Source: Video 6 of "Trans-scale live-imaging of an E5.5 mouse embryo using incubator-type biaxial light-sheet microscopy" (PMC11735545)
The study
The authors built a light-sheet microscope inside a two-layered incubator to follow single cells in living mouse embryos from embryonic day (E) 5.5, and tested how illumination conditions affect embryos and embryoid bodies.

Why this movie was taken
It belongs to the tests of laser dose. An R26-H2B-EGFP embryo at E5.5, embedded in collagen gel, was imaged with 488-nm excitation at, according to the text, ten times the irradiation power used for their standard imaging. H2B-EGFP is expressed ubiquitously and marks nuclei (grey, brighter is more signal). These are optical sections, not projections. The two panels carry no labels; they are probably the two orthogonal camera views (vertical and horizontal) of the same embryo, but which is which is not stated. One frame every 5 min for 20 h (240 frames). No clock or scale bar is printed. The paper describes the embryo as having an embryonic region, with epiblast and a cell-less cavity, and an extraembryonic region, with visceral endoderm among its tissues; none is labelled here.

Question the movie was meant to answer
How do the size, shape and internal organisation of an E5.5 embryo behave over time under higher laser power?

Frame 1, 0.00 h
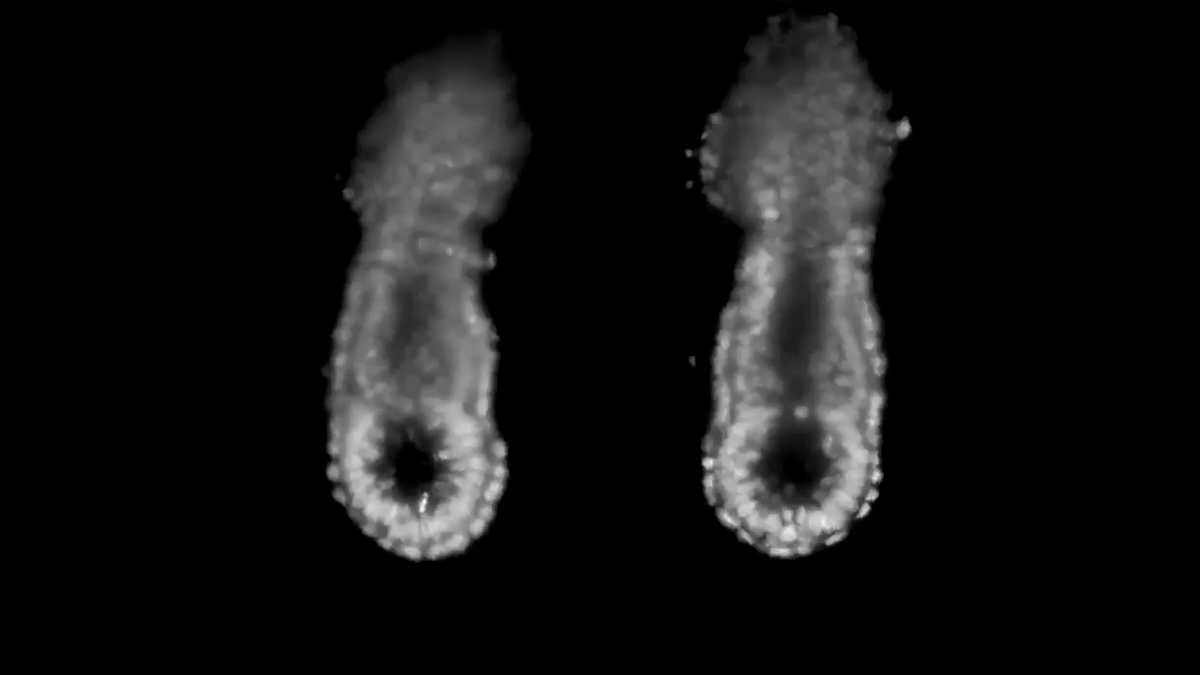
The embryo is an egg cylinder in which three lineages are building the body axis together. At the distal end, the epiblast, which will form the fetus, is a pseudostratified cup: its crowded H2B-EGFP nuclei radiate around a cell-less cavity. Visceral endoderm wraps it as a single outer layer of separate nuclei, handling nutrient uptake and, in other studies, supplying patterning signals. Proximally lie what are probably the extraembryonic ectoderm and, above the constriction, the ectoplacental cone. The darker core of the extraembryonic part could be a narrow lumen or simply light lost in deep tissue.

Normally, epiblast nuclei shuttle between base and apex and divide at the cavity surface, so rapid proliferation enlarges the cup while the epithelium stays sealed. A compact, very bright bar at that surface fits a metaphase plate; standing perpendicular to the lining, it would place both daughters within the epithelium. A pyknotic nucleus is less likely given its shape.

The experiment asks whether this growth and order survive about tenfold laser power, which could cause photochemical damage, stalling division or killing cells. At the start the embryo looks healthy: the layers are continuous, the cavity is open and clear, and only a few bright bodies, perhaps debris or dying cells, cling outside.

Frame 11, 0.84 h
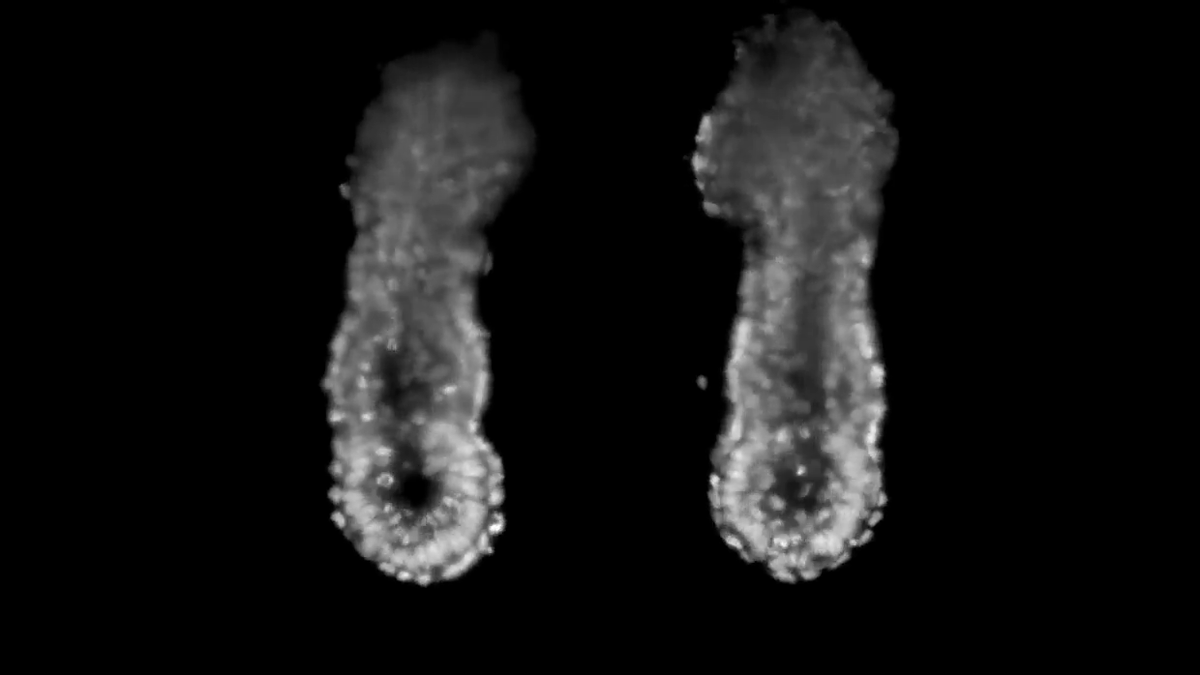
The epiblast is losing its open cavity and smooth lining, which may be the first sign of light stress. The bar at the cavity surface persists at 0.17 h and gives way by 0.25 h to small bright bodies on either side, supporting an anaphase that splits within the epithelium. From about 0.42 h, more compact, bright nuclei gather at the lining. Apical mitosis could explain these, but by 0.84 h they are numerous, some ring-shaped and some within the cavity. Rings could be prometaphase chromosomes seen end-on or apoptotic chromatin lining the nuclear edge; nuclei in the lumen would suggest extrusion, though a shifted section could bring the wall into view.

Bright nuclei also appear in the visceral endoderm and extraembryonic tissue, so the response is not confined to epiblast. The embryo has lengthened slightly in both views, too fast to credit to growth alone; tissue rearrangement is likelier. The visceral endoderm still encloses it, so gross architecture holds.

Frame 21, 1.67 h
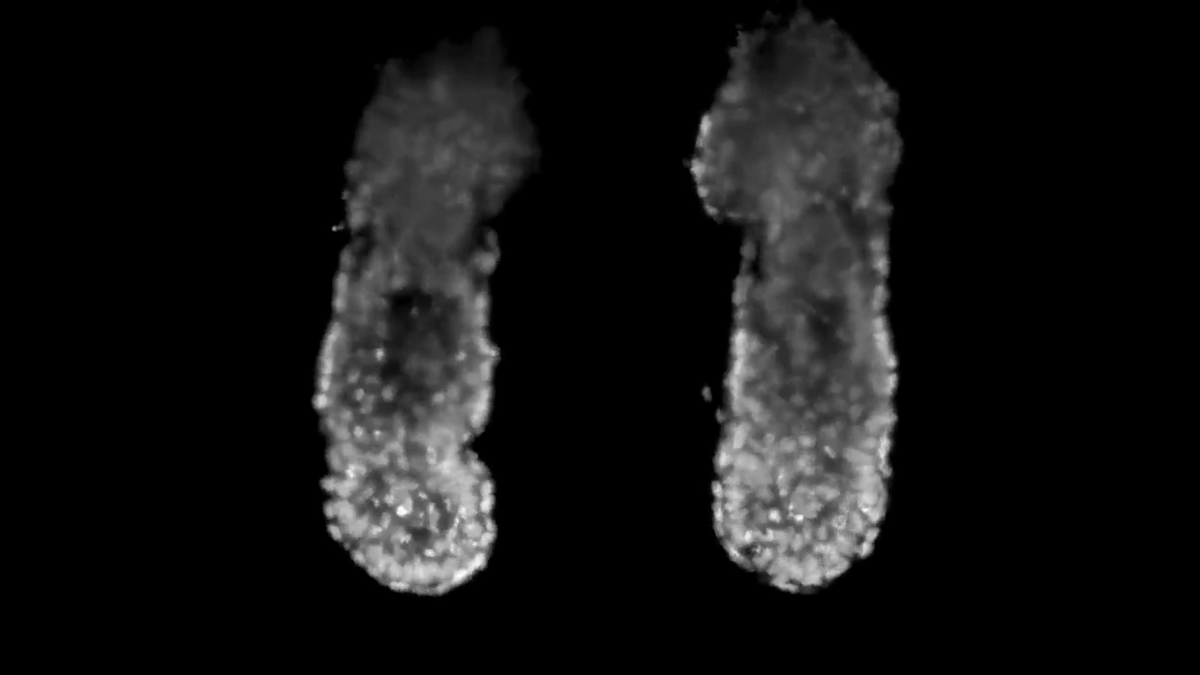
The open epiblast cavity is giving way to cells and condensed chromatin. It narrows to a slit by about 1.1 h in one view, is already crowded in the other by 1.26 h, and by 1.67 h the distal wall has lost much of its radial nuclear order. Bar-like figures near the lining at 1.00 h suggest apical mitoses. The later irregular clumps and specks fit fragmenting apoptotic nuclei better, though some may be stalled mitoses. Light-induced damage could cause both arrest and extrusion into the lumen. A section drifting into the wall would also show crowded apical mitoses face-on, so the filling alone does not prove death.

The extraembryonic core instead becomes dim, and in one view a broad dark space appears from about 1.26 h, perhaps a widening lumen, cell loss or another plane. Gaps near the proximal constriction suggest that inner tissue is separating from the outer layer. The visceral endoderm still encloses the distal embryo, so its outer form outlasts the epiblast's order.

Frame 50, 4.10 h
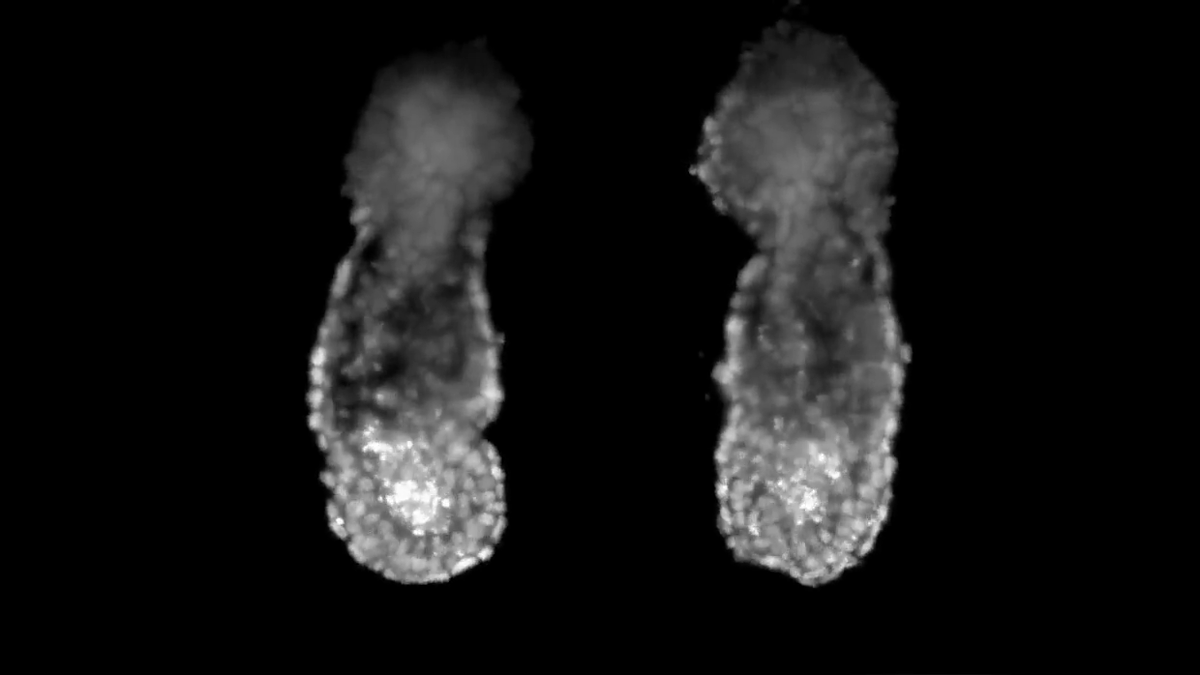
The epiblast now appears to be dying into its own cavity. Scattered bright bodies at 1.67 h cluster centrally by 2.09 h, multiply through 3.26 h and merge into a dense mass by 4.10 h, with a second patch at the extraembryonic border. This strengthens the apoptotic reading over mitosis: the specks vary in size, accumulate for two hours and appear in both views, which section drift alone would not readily explain. Fragments also flare briefly in the wall, so dying cells are probably being shed inward. The surviving nuclei look rounder and more widely spaced, no longer a columnar epithelium.

The visceral endoderm stays a continuous row with few fragments. In gastrulating embryos, epiblast is far more prone to DNA-damage apoptosis than extraembryonic tissue; a similar difference may operate here.

Dim nuclei replace much of the extraembryonic dark space, while irregular gaps open elsewhere, so loosening or rearranging tissue now fits better than a steadily widening lumen. The embryo is not elongating.

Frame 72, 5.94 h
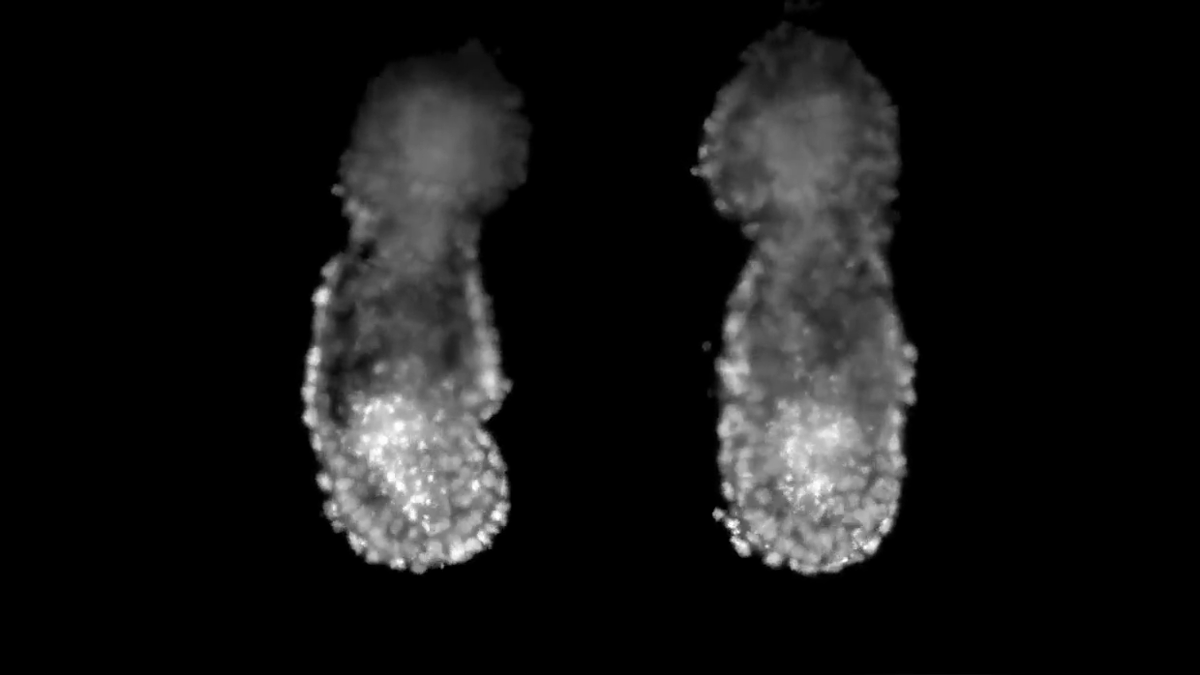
The visceral endoderm, which had outlasted the epiblast, now changes shape, and at least one of its cells is dividing. On one distal flank a nucleus condenses into a bright plate standing out from the surface from 5.19 h; by 5.61 h two compact nuclei lie there along the layer, which fits metaphase and anaphase rather than extrusion. Elsewhere the flattened distal nuclei round up by 5.94 h, turning the smooth covering into a beaded row. In the other view, a rounded body bulges outward beside granular bright chromatin from 5.61 h. That rounding could be more cells entering mitosis, contraction of the layer, or weakened adhesion with early extrusion, so damage to the endoderm is possible but not shown.

Inside, the compact debris mass spreads into a grainy band reaching the extraembryonic border, with finer specks in a diffuse glow. Apoptotic bodies are probably breaking up, being displaced or being engulfed by neighbours, though deeper out-of-focus debris could add to the glow. Bright bars in the epiblast wall at 4.44 h, gone by 4.69 h, and again at 5.44 h could be late divisions or condensed dying chromatin.

The distal tip retracts slightly in both views, consistent with tissue rounding up or contracting rather than growing.

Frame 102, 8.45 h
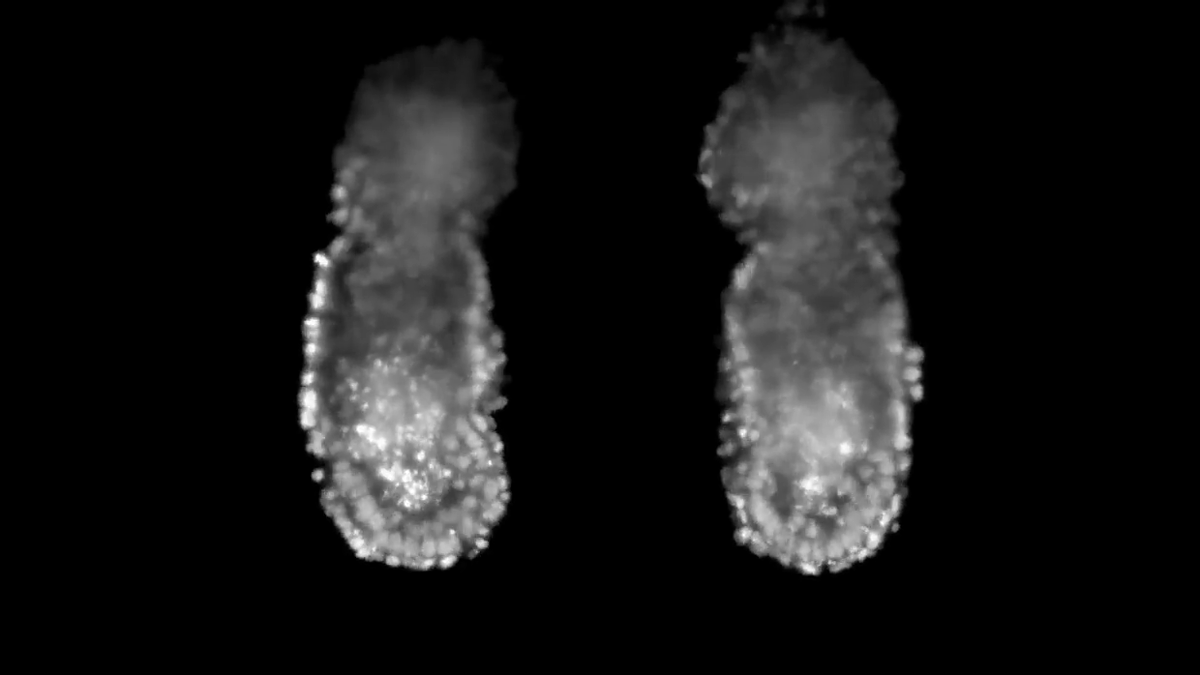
The surviving epiblast is rebuilding an epithelium around its dead cells. From about 6.78 h a dark space separates the distal wall from the debris. By 8.45 h elongated nuclei again radiate in a curved layer around that space, clearly in one view and more roughly in the other. Survivors are probably re-establishing apical-basal polarity and closing ranks after shedding damaged neighbours. A shifted section could sharpen the layer, but its appearance in both views favours real recovery, so many epiblast cells must have survived.

The shed chromatin remains confined to the cavity and breaks into looser clusters, consistent with degradation, dispersal or engulfment. Brief bright, elongated bodies near the lining at 7.62 and 8.03 h could be mitoses, but pyknotic fragments are equally plausible.

The visceral endoderm goes on dividing. Over the extraembryonic region one nucleus becomes a bright ring at 7.36 h and two separating bodies at 7.45 h, the prometaphase-to-anaphase sequence, so these cells still complete mitosis under the laser and some of the rounding along the flanks is mitotic. Distally, the layer again forms a close-fitting row with some flattened nuclei, which weakens the case for its failure. The embryo has not lengthened, so repair is not yet accompanied by visible growth.

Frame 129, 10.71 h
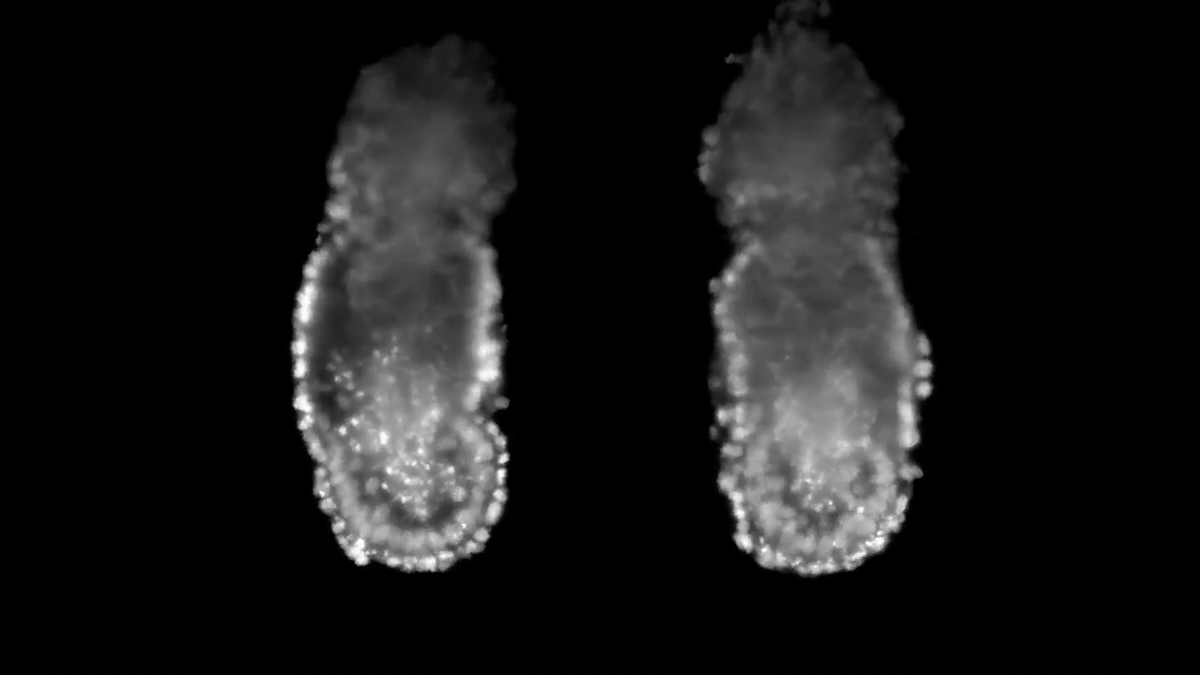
The surviving epiblast is consolidating into a curved cup, which strengthens the recovery reading. By 9.54 h its elongated nuclei form a nearly continuous wall around the cavity, and by 10.71 h the wall curls inward at the extraembryonic border on one flank. Probably the cells have restored junctions and apical-basal polarity, reopening a fluid-filled lumen, though nuclei alone cannot show a seal. A few pale, rounded nuclei project into or lie within this space from 9.96 h; late extrusion is likely, although apical mitotic rounding is possible.

The shed chromatin breaks from dense clumps into sparse, smaller specks, fitting degradation or uptake by neighbours. Bleaching may contribute, but the visceral endoderm stays bright, so it cannot easily explain the fragmentation. Meanwhile granular bright clumps build up among the distal endoderm nuclei from about 9.7 h in both views: perhaps engulfed epiblast chromatin, perhaps dying endoderm.

Over the extraembryonic region the visceral endoderm is a smoother, more continuous row, and still divides: one condensed nucleus splits into a separating pair between 9.21 and 9.37 h. The layer bows outward on one side as the dark gap beneath widens, suggesting detachment, fluid accumulation or shrinkage of the inner tissue. The embryo broadens slightly without clear lengthening, so order is returning faster than growth.

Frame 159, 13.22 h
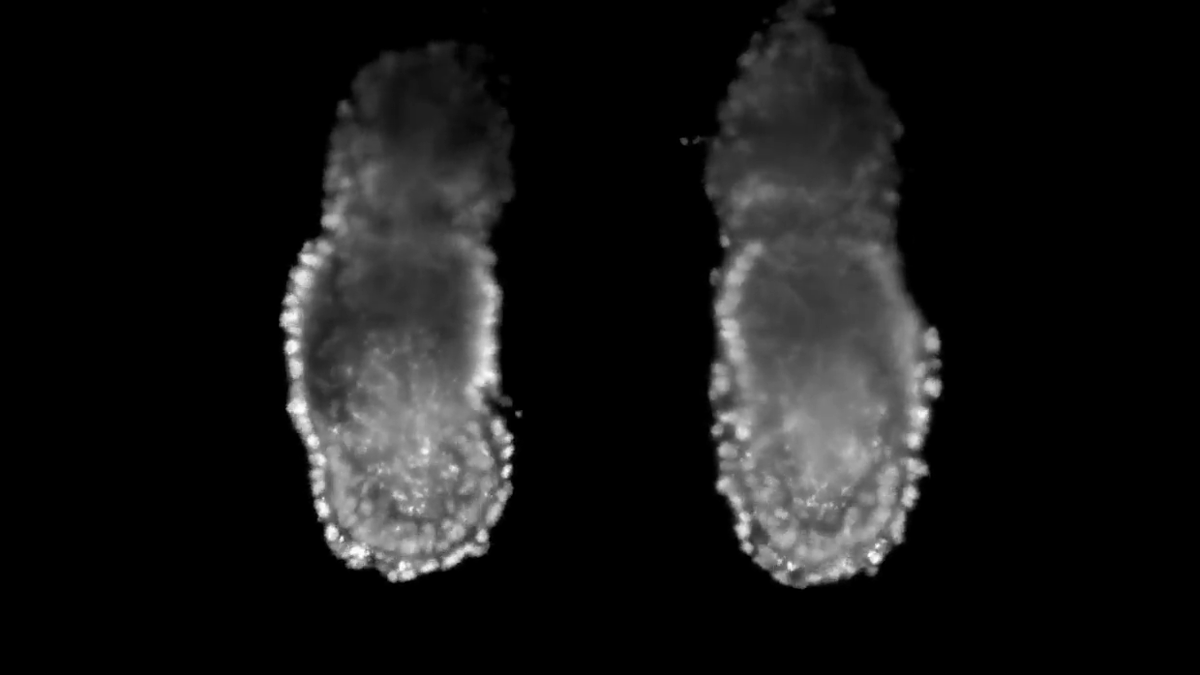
The epiblast is losing part of its rebuilt order. Its wall peaks as a smooth, curled epithelium at about 11.1 to 12.0 h, though already interrupted distally. By 12.80 h the same wall has broken into separate, rounded nuclei, some lying in the cavity, and the lumen is crowded again by 13.22 h. A second round of shedding is likely under continued light. Cells released from arrest could also be rounding for mitosis, but I see no clear run of metaphase plates or daughter pairs in the epiblast. The other view keeps a recognisable curved layer, so the loss is either regional or partly a shifted section.

Darker gaps separate epiblast from distal visceral endoderm, suggesting weakened attachment to the shared basement membrane. The bright clumps in that endoderm persist and its distal outline becomes ragged. The old cavity debris keeps fading, fitting clearance, with some bleaching possible. The extraembryonic endoderm remains a continuous row and bows slightly further outward, while the embryo barely lengthens.

Inside the probable ectoplacental cone, a dim pocket appears on one side by about 12.05 h and is broader by 13.22 h. Tissue farther from the embryo stays as bright or brighter, so lost light alone does not explain it; cells may be thinning out or fluid collecting.

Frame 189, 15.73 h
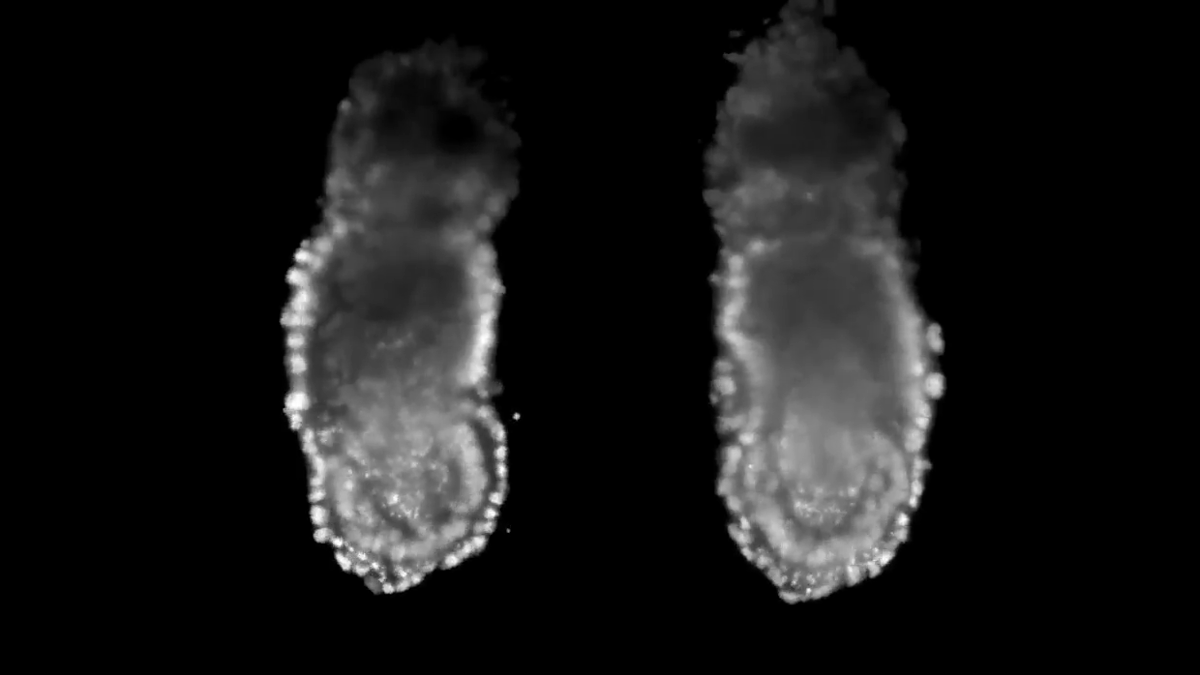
The epiblast closes ranks again, so the disorder at 13.22 h was a passing bout of shedding or rounding, or partly a shifted section, rather than lasting loss of the epithelium. From 14.06 h its nuclei realign into a wall, and by 15.31 to 15.73 h a smooth cup curls inward at the extraembryonic border in both views. Survivors have probably re-tightened their apical junctions.

The dark gap between epiblast and visceral endoderm lengthens and widens along one flank, fitting detachment from the basement membrane, fluid entry or contraction of the cup. The endoderm bordering that gap still cycles: one nucleus opens into a bright ring at 14.73 to 14.81 h and is a compact bright body by 15.06 h, as in prometaphase and metaphase. Distally, the endoderm holds fine bright specks between its outer nuclei and the epiblast. Engulfed apoptotic chromatin is likely, since visceral endoderm is strongly endocytic (PMC6629654), but its own cells may also be dying.

Specks reaching into the extraembryonic core fade, while cavity debris persists. The pocket in the probable ectoplacental cone darkens into a discrete space by 15.73 h in both views, so a real cavity or local cell loss is likely. The distal tip becomes more pointed and extends slightly in both views, possibly endoderm bulging rather than true growth.

